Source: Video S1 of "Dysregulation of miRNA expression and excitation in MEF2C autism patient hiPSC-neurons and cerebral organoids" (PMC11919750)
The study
The authors make cerebrocortical neurons (2D cultures) and cerebral organoids from human induced pluripotent stem cells (hiPSCs), carrying or not carrying mutations in the transcription factor gene MEF2C that are linked to a severe form of autism/intellectual disability. They compare cell types, synapses and electrical activity, and test a drug, NitroSynapsin.

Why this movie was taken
It is the control recording, a 2D culture of hiPSC-derived neurons and astrocytes without a MEF2C mutation; no drug is mentioned. Which control line is not stated. Cells are loaded with the dye Fluo-4, whose fluorescence rises with intracellular calcium. One panel, shown in false colour (black-blue through purple and red to yellow, apparently dim to bright; no colour key). The authors tell neurons from astrocytes by shape; nothing in the frames labels them. 40X oil objective; methods give imaging at 33 frames per second, but playback was altered and no clock is printed, so real time is uncertain. Scale bar 10 µm.

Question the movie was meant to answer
What does intracellular calcium do in an unstimulated control culture: in which cells, if any, does it change, how often, and how are any changes related between cells?

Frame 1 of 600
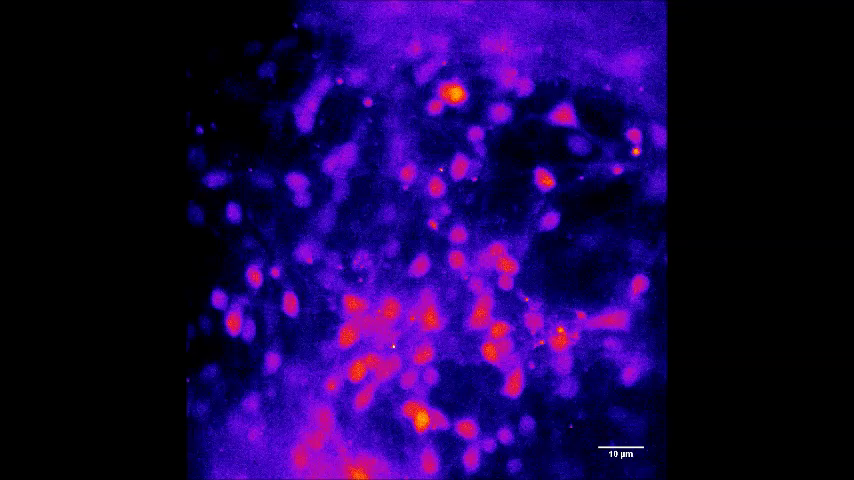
These human neurons and astrocytes share a culture in which calcium can report activity. A resting neuron holds cytosolic calcium near 100 nM by pumping it out and into the ER. When it fires, voltage-gated channels, joined by NMDA receptors during synaptic drive, let calcium in, so Fluo-4 typically brightens within tens of milliseconds and dims over a second or so as pumps clear the load. Astrocytes usually signal more slowly, largely through IP3-triggered release from the ER. With no stimulus described, the recording tests whether cells generate such transients themselves, and whether they fire alone or together through synapses, the baseline against which MEF2C-mutant cultures are compared.

At this moment dozens of cells hold dye. Many have compact, oval somata, probably neurons, and one angular soma extends thin processes; the broader, fainter, elongated bodies could be astrocytes or cells below focus. Somata crowd into a cluster in the lower centre, where neurites probably overlap, though out-of-focus cells add haze there. A few somata are much brighter than their neighbours, but Fluo-4 is not ratiometric, so they may be caught mid-transient, hold higher resting calcium, or simply contain more dye. A single frame cannot show activity; only change against each cell's own baseline will.

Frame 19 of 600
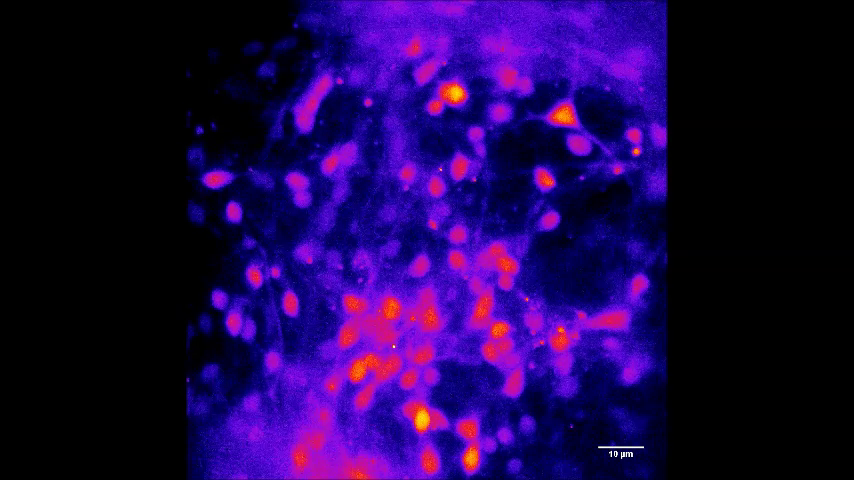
The culture is active without stimulation: different cells generate calcium transients at different moments, with no culture-wide burst so far. Two neighbouring upper somata peak around frame 10 and then fade, two lower somata rise by frame 13, and the angular neuron, a spindle-shaped cell at the left and an elongated cell brighten by frame 16. The angular neuron dims until frame 12 before it fires, so frame 1 caught it recovering from an earlier burst. Fluo-4 rises within about three frames and falls more slowly, as expected when spikes open voltage-gated channels and pumps then clear the load. The neuron's processes brighten with its soma, so calcium rises through its arbor, probably as action potentials invade the dendrites.

Onsets crowd together at about frames 14-19, when roughly 14 of 68 measured cells start to rise. That is close to the upper limit of what independent firing at these rates would give, so shared synaptic input is possible but not shown. The elongated cell rises by frame 4, recovers, then rises again by frame 16; such quick repetition weakens my suggestion that bodies of this shape are astrocytes, though playback timing is uncertain. The brightest upper soma barely changes, favouring dye load or high resting calcium over a transient.

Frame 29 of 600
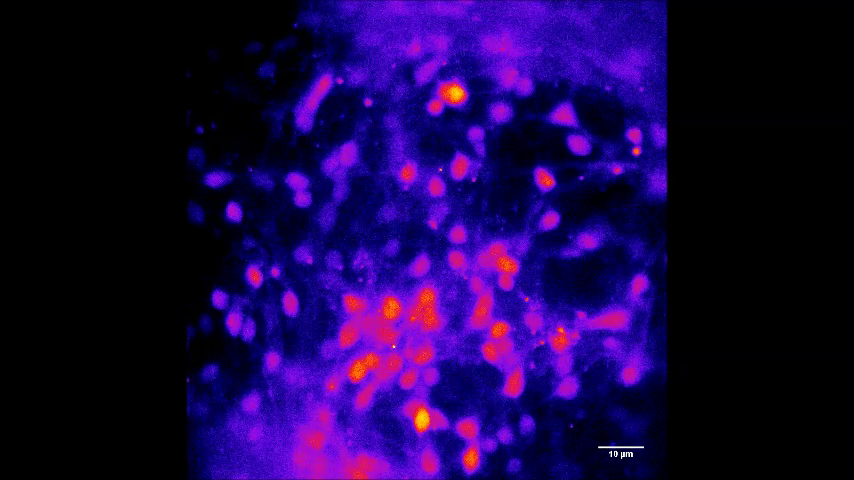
The network keeps handing activity between cells: one set recovers while another becomes active. The angular neuron's soma and processes dim through this interval, and the left spindle-shaped cell and several upper cells fade too, as expected if firing has stopped and pumps and exchangers are clearing the load. Meanwhile a mid-field soma, two lower-right somata and a process beside one of them brighten by about frame 24, and part of the central cluster by frames 27-29. A right-edge soma and the long neurite crossing below the angular neuron also light by about frame 22. Summed over the field, calcium signal peaks near frame 21, about a tenth above its level at frames 8 and 29, because many transients and diffuse neurite signal overlap then. This is a loose, partial convergence, since many cells do not join.

A cell almost invisible at rest, in the sparse area to the right, switches on between frames 25 and 29. Its body and adjoining processes reach half their rise in the same frame, near 28, so calcium does not visibly travel from one part to another. A slightly defocused neuron whose spikes load soma and neurites fits better than an astrocyte-like wave of step-by-step ER release, although two cells driven together could look similar.

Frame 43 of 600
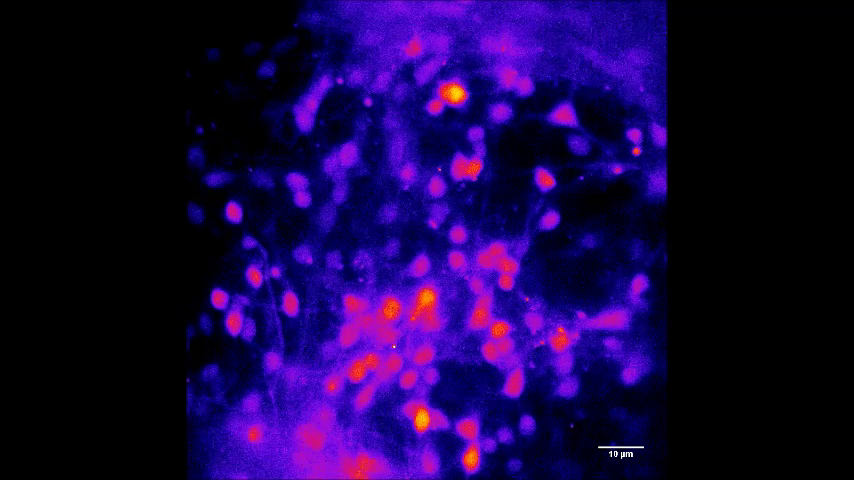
The angular neuron fires again, so individual cells activate repeatedly while the culture still shows no shared burst. Its soma and processes brighten together by frame 31, peak near frame 34 and are nearly back to baseline by frame 43, a fast rise and slower fall that fits another brief spike burst followed by calcium clearance. Its neighbours mostly do not follow; one upper soma flashes near frame 34.

At the left, activity looks more grouped. One soma rises by frame 36, then two nearby somata and a long, thin neurite leading from a small cell body brighten by about frames 41-43. Shared synaptic input could recruit them, but these frames show no connection. Near mid-field, a barely visible cell beside a brighter soma switches on between frames 41 and 43.

The faint right-hand cell peaks near frame 33 and has mostly faded by frame 43, its soma and processes declining together. A brief event of this shape, with a rise of a few frames and a fall of about ten, again fits a defocused neuron recovering from a spike burst.

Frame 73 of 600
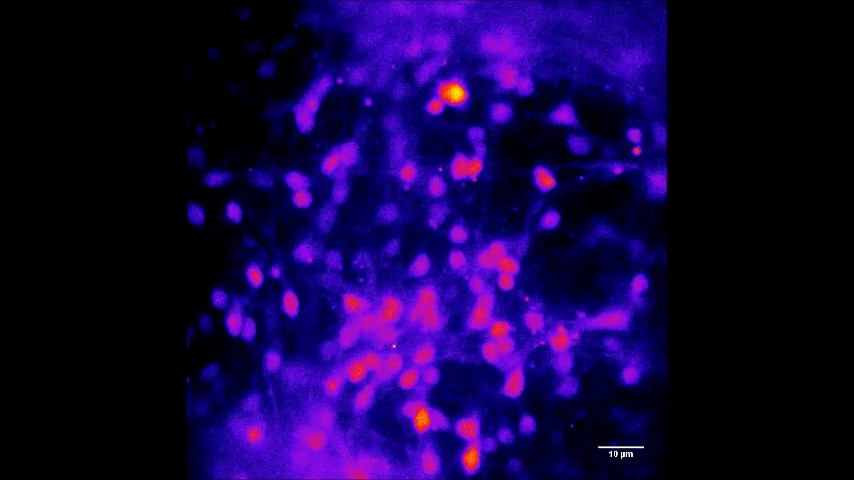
Cells keep firing on their own schedules, but around frames 52-60 several distant cells are active together, in a partial convergence much like that near frames 14-21. The angular neuron recovers from its previous burst by frame 53, fires again by frame 58 with its processes lit, and returns near baseline by frame 73. Its peaks near frames 18, 34 and 60 suggest recurrent but not clock-like bursting. Around this third burst, a small upper soma, the faint cell in the sparse area to the right, a spindle-shaped cell at the left, a lower-right soma and a previously invisible cell at the upper-left margin also brighten. Common synaptic input could link them, but most of the culture stays out and chance overlap remains possible.

A long neurite crossing below the angular neuron brightens near frame 68, while that neuron is dimming and a cell at the right edge is rising. It probably belongs to that second cell, so crossing neurites need not share activity. The earlier left-hand group meanwhile declines unevenly, and its thin neurite fades before some of the somata.

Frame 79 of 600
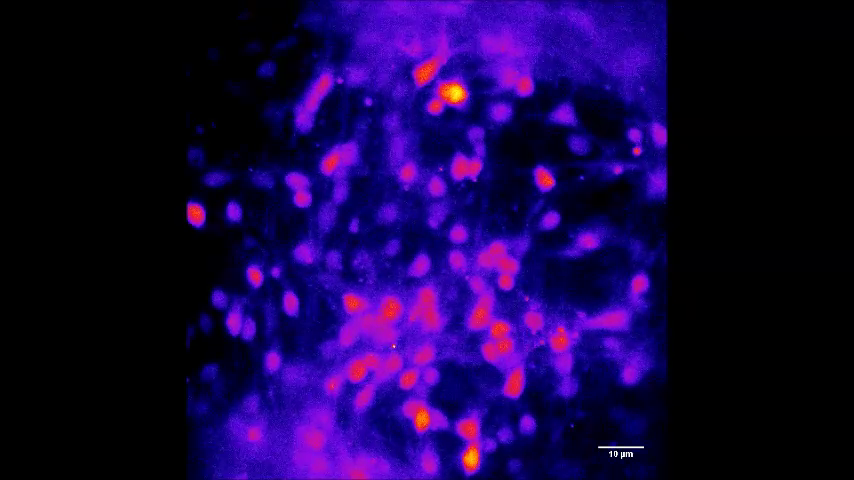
The network recruits another scattered set of cells, this time without the angular neuron, which stays near baseline. An upper soma and a soma at the far left rise first, by frames 74-75. By frame 76 an elongated soma beside the brightest upper cell and a soma at the right edge, different from the crossing neurite's likely owner, have joined, and several more cells brighten by frames 77-79. Cells so far apart rising within a few frames argues against a calcium wave creeping from cell to cell. Shared synaptic drive through long neurites could do it, but no more cells join than independent firing at these rates would bring together. The central cluster hardly participates.

The faint cell in the sparse area activates a third time, after its rises near frames 29 and 58. Diffuse signal along its processes appears by frame 76, and a compact soma stands out by frames 78-79. This recurrence and neurite-like form further favour a slightly defocused neuron, though an astrocyte is not excluded. Meanwhile, the long neurite below the angular neuron dims as its calcium load clears.

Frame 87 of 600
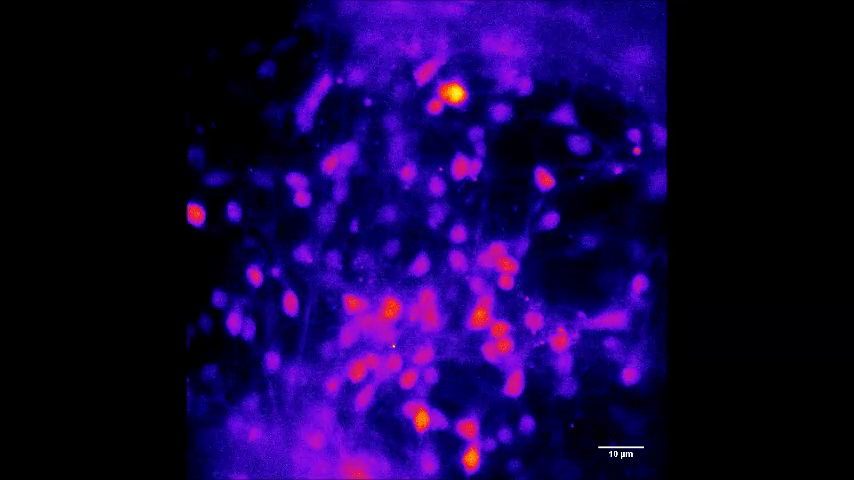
The scattered group active around frame 79 now recovers while other cells take over, so it did not grow into a culture-wide burst. The first upper soma, the elongated cell and the faint cell in the sparse area all dim. The faint cell's processes clear only slightly ahead of its soma, which is nearly gone by frame 87; thin neurites, with more membrane per volume, should clear calcium faster, but the difference here is small.

A lower-right soma brightens by frame 82 together with a long, straight process leading away from it, which suggests a neuron whose spikes load both soma and neurite. A soma beside the central cluster also rises by frame 82. One cell in the small mid-right group follows by frames 86-87 while its touching neighbours barely change, so contact alone does not share the calcium signal. A soma below the quiet angular neuron and several thin neurites, including one on the left, also emerge by then. These staggered onsets again favour local or weakly coupled firing.

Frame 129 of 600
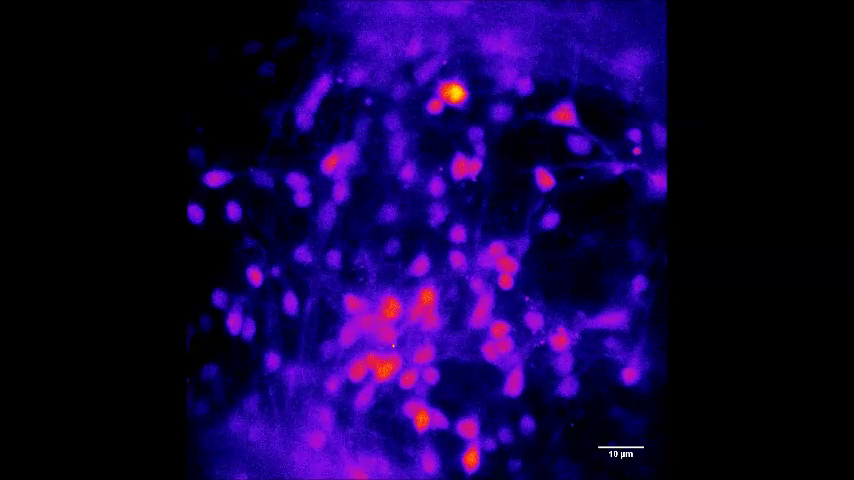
The angular neuron completes two more bursts, so recurrent firing persists, but its partners are inconsistent. Its soma and processes are bright by frame 94, near baseline by 115-122, and bright again by 129. The gaps from its previous burst, about 35 frames each, are longer than before. The faint cell in the sparse area is active with it at frame 94, rises again alone near 108, then stays silent at 129; loose or intermittent shared input, or chance overlap, fits better than obligatory coupling.

The densest recruitment comes while the angular neuron is quiet, at about frames 109-119, when a small upper-right soma, the left spindle-shaped cell, a lower soma and several others rise within a few frames; this is still no more than independent firing could produce. Activity also rotates within the central cluster: a left soma is bright by 101, an upper-right one from 108 to 122, and a lower group by 129. Close packing therefore does not force synchrony.

The long crossing neurite brightens by 115 while the angular neuron is quiet, supporting separate ownership. The far-left soma declines slowly until about 122 and then falls faster, a plateau that could reflect repeated spiking or slower, astrocyte-like signalling.

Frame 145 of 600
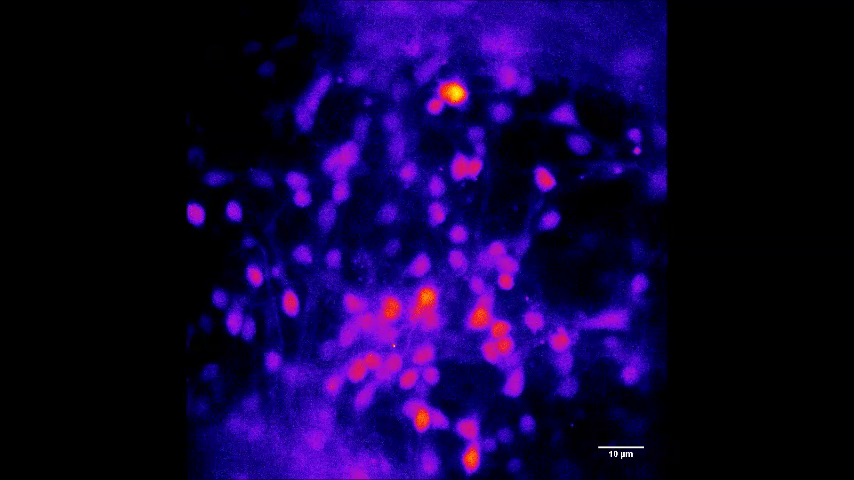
Activity passes to a new set of cells while the frame-129 group recovers, so the culture still turns over without a shared burst. The angular neuron and its processes dim gradually to near baseline by frames 142-145, while the lower central group has already faded by 134-137. Cells therefore clear calcium at different rates, or some keep spiking longer than others.

New onsets are staggered: a mid-field soma and one right of the central cluster rise by frame 137, a soma close to the latter by 140-142, and the cluster's upper-right soma by 145. This local sequence could reflect synaptic recruitment, but the frames show no connection, and distant cells activate too, including a lower-left soma that builds from about 137-140.

The far-left soma dims until about 140, then begins to brighten again, but less steeply than the mid-field soma, which completes its rise in about three frames. Its cell type stays open: a train of spikes or a slower, ER-driven signal could both give such a climb. The upper-left elongated cell also completes a brief transient, peaking near 132-134, more neuron-like than its shape implies.

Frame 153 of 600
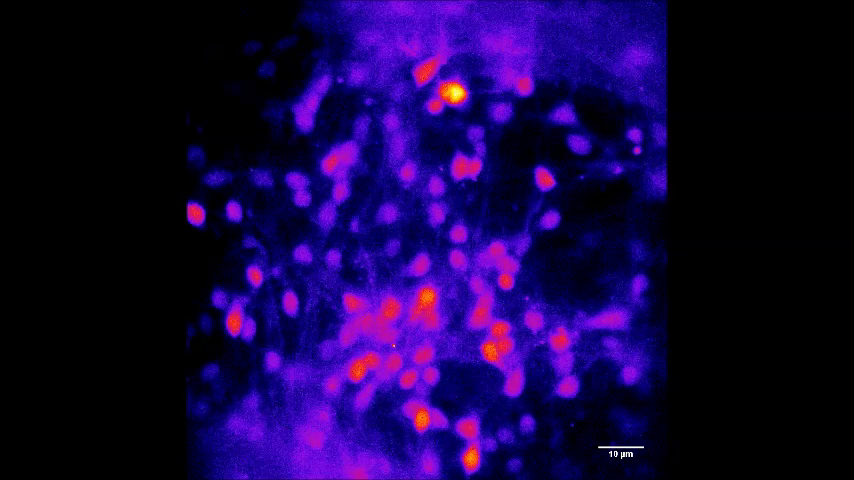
The culture recruits two scattered sets of cells in quick succession, still without a shared burst. The elongated soma beside the brightest upper cell, active earlier near frame 76, starts rising at 146, is strong by 149 and stays high at 153. One soma of a tightly apposed upper-left pair also starts at 146, but peaks near 148-149 and is already fading by 152-153, while its partner changes little. Their matching onsets could reflect common synaptic input; the different decays probably reflect longer spiking or slower calcium clearance in the elongated cell.

By 152-153 a second set brightens: a left-hand soma, a small upper-right soma, one at the lower right, and cells in and beside the central cluster. They are too far apart for a creeping wave, though chance overlap remains possible. The angular neuron stays quiet. The far-left soma is still climbing, more than ten frames after its rise began near 140, so its calcium builds gradually rather than in one step. Continued spiking could do this, but slower, astrocyte-like release is equally possible.

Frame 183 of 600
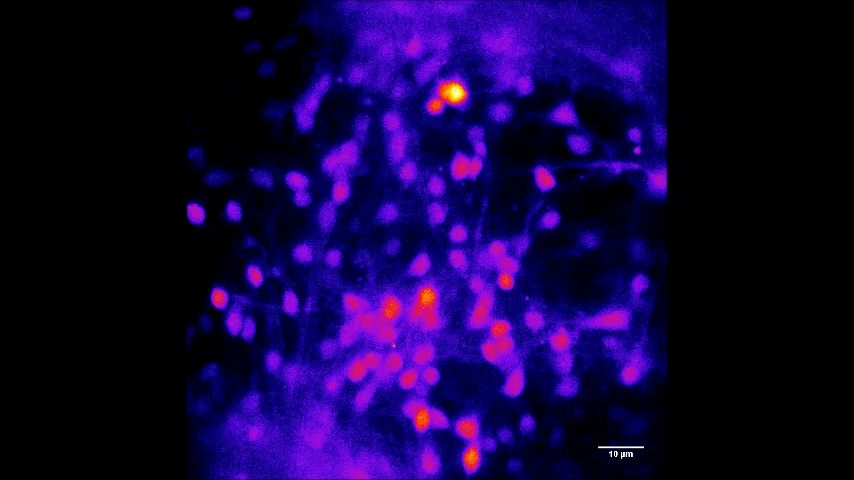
The network again activates a scattered set of cells, including the angular neuron, but most of the culture stays out. The angular neuron is quiet at 163, bright with its processes at 168-173, and near baseline by 183. This burst comes about 39 frames after the last, so its firing stays recurrent but only loosely regular. The near-invisible upper-left margin cell, silent since its rise around frame 60, and a left soma with a thin neurite also brighten by 168. The faint cell in the sparse area and a wedge-shaped cell below it follow by 173. The faint cell has now joined several of the angular neuron's bursts, but also fired without it, so intermittent shared input remains plausible but unproven.

By 183 the right-edge soma and the long crossing neurite brighten together while the angular neuron dims, strengthening the case that they belong to one neuron. The elongated upper cell has recovered, whereas the far-left soma declines only slowly, consistent with tapering spiking or slow clearance.

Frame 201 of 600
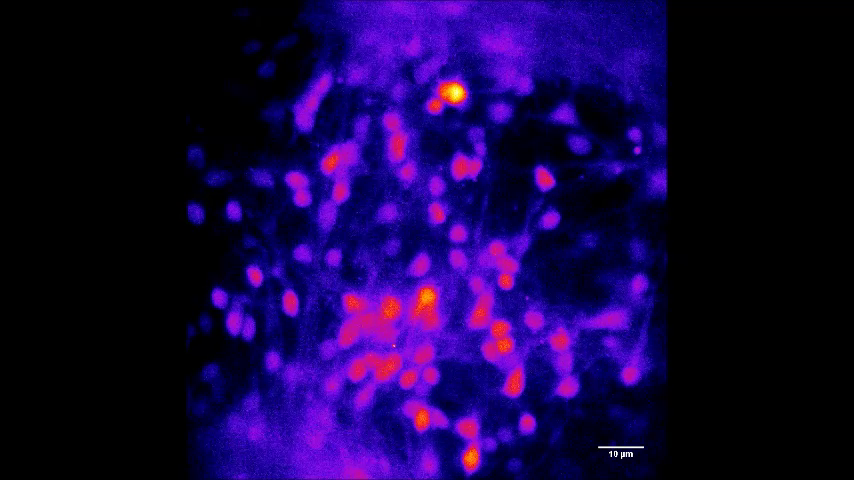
Activity converges more than at any earlier time: a broad but incomplete set of cells rises at about frames 193-204, while the angular neuron stays quiet. Between 195 and 198, an upper elongated cell, a mid-field soma, a left-hand soma, part of the central cluster and two somata to its right brighten. Lower cluster cells and another lower-right soma follow by 201. About 18 of 68 measured cells join, more than independently firing cells would bring together in about 99 of 100 random shifts of their timing. Such quick, scattered recruitment therefore suggests shared synaptic drive, although many cells stay out. Within the tight trio right of the cluster, one soma rises most, so contact does not impose synchrony.

A different kind of signal builds in two blurred, elongated bodies in the upper middle of the field. The brighter one climbs steadily from about 183 to 201, far slower than the three-frame rises around it. This is the most astrocyte-like event so far, probably ER release, though defocus hides the cell's form.

Earlier, a lower-right soma and its fine process fire by 186 and again by 196, before the first load clears. The faint cell in the sparse area also fires at 186-192 without the angular neuron, weakening the case for shared input between them. The right-edge soma and crossing neurite dim together, supporting their pairing.

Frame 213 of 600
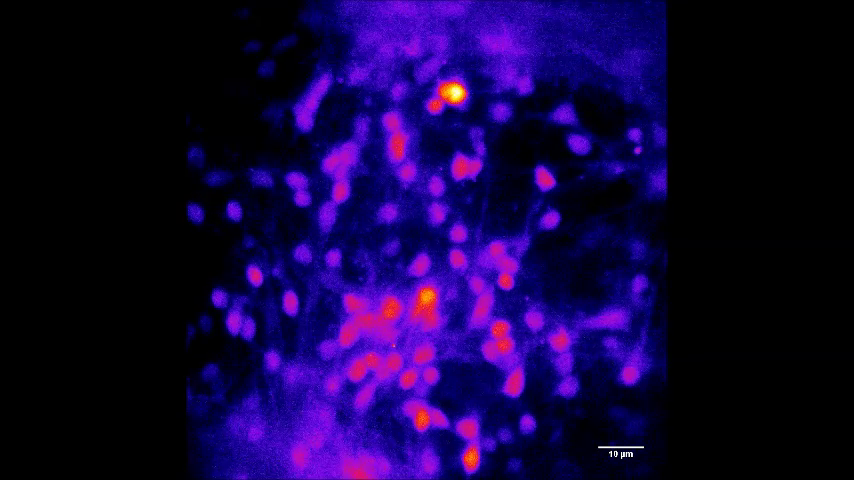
The broad set of cells active around frame 201 now recovers without recruiting the rest of the culture, so that convergence ends as another partial event. The mid-field soma is already dim by 205-207, while the upper elongated cell is only then peaking, and a left-hand soma, the lower cluster and somata to its right fade more gradually, through 211-213. Spiking probably stopped earlier in the first cell, or it clears calcium faster.

A few others take over. A small soma near the upper right brightens by 203-205 and has faded by 213, a soma at the cluster's left side rises by 205, and two blurred cells at the lower left rise by 207-209 and remain elevated. Their slower course could reflect sustained spiking or astrocyte signalling; defocus prevents a choice. The slowly rising elongated body in the upper middle does not recover with the group: it stays at its new level through 213, so it follows its own, much slower timing.

The angular neuron stays quiet at least 40 frames after its last burst, longer than its previous gaps, which further weakens any regular rhythm.

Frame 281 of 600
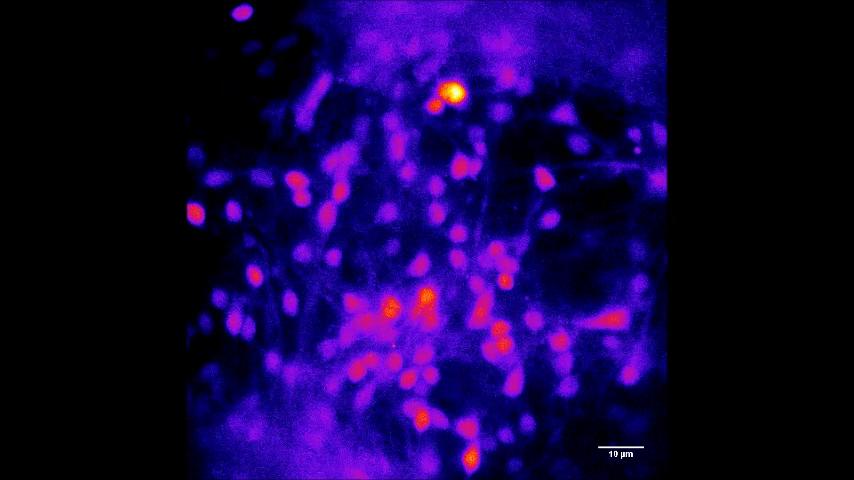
Individual cells keep firing on their own timetables, without a culture-wide burst. The angular neuron ends a long quiet spell: its soma and processes brighten by frame 258 and dim through 281, with a peak about 92 frames after its last one and no event between. A small upper soma and the wedge-shaped lower-right cell rise with it, but the wedge-shaped cell is bright again at 281 without it. The faint cell in the sparse area is already active at 247 and fading by 258, another loose association.

A touching left-hand pair is informative: the lower soma fires at 224, the upper at 245, the lower again at 270, and the upper by 281 while the lower is still recovering. They take turns here, which argues against strong electrical coupling and for separate synaptic drive.

The slowly activated elongated body in the upper middle stays high until about 240 and then sinks gradually through 281, with its fainter neighbour peaking near 230. A signal this slow in both directions fits astrocyte calcium release better than a spike burst, but nothing here identifies the cell.

The right-edge soma and crossing neurite again light together by 277-281, further supporting one neuron. The far-left soma rises by 247 and stays high, while the near-invisible upper-left margin cell switches on again by 281.

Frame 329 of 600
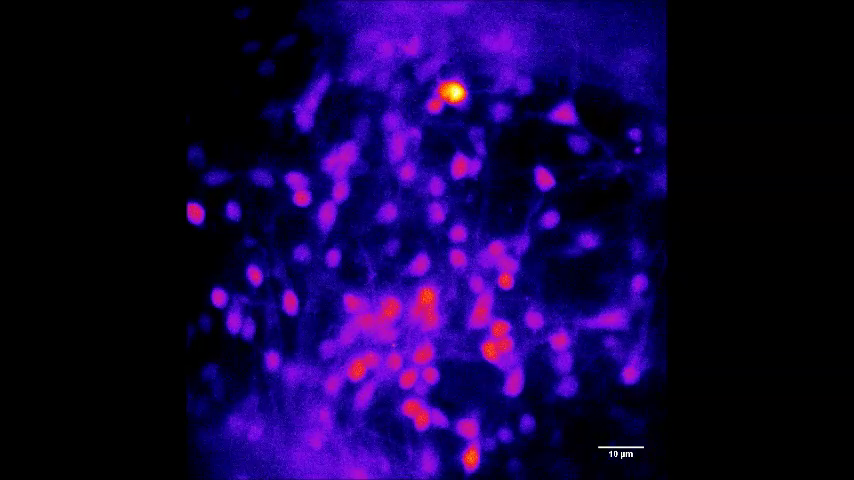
The angular neuron bursts again by frame 321, about 65 frames after its last burst, with processes lit through 329. Its rise is only about a third as large as at the start, so each burst now adds less measured calcium. The oval soma just below it flashes near 309 and is fading by 317-321. That order could reflect synaptic relay; the two rose within about two frames of each other near 58, 90 and 128, but the oval cell has also fired alone, so any shared input is intermittent. The faint cell in the sparse area fires without the angular neuron at 289, is nearly invisible by 305-313, then rises again with it by 323-329.

Activity remains local elsewhere. In the trio right of the cluster, one soma starts at 313, peaks near 321 and remains raised at 329 while its contacts change little. The touching left-hand pair separates again: the upper soma fires alone near 300, the lower near 321.

Recovery times differ: the upper-left margin cell is about half recovered by 289 and nearly dark by 300, the wedge-shaped cell stays high because it fires a second time near 300, and a left-hand soma remains raised from 289 to 329, probably through continued spiking or slow clearance. The right-edge soma and crossing neurite fade together, again fitting one neuron.

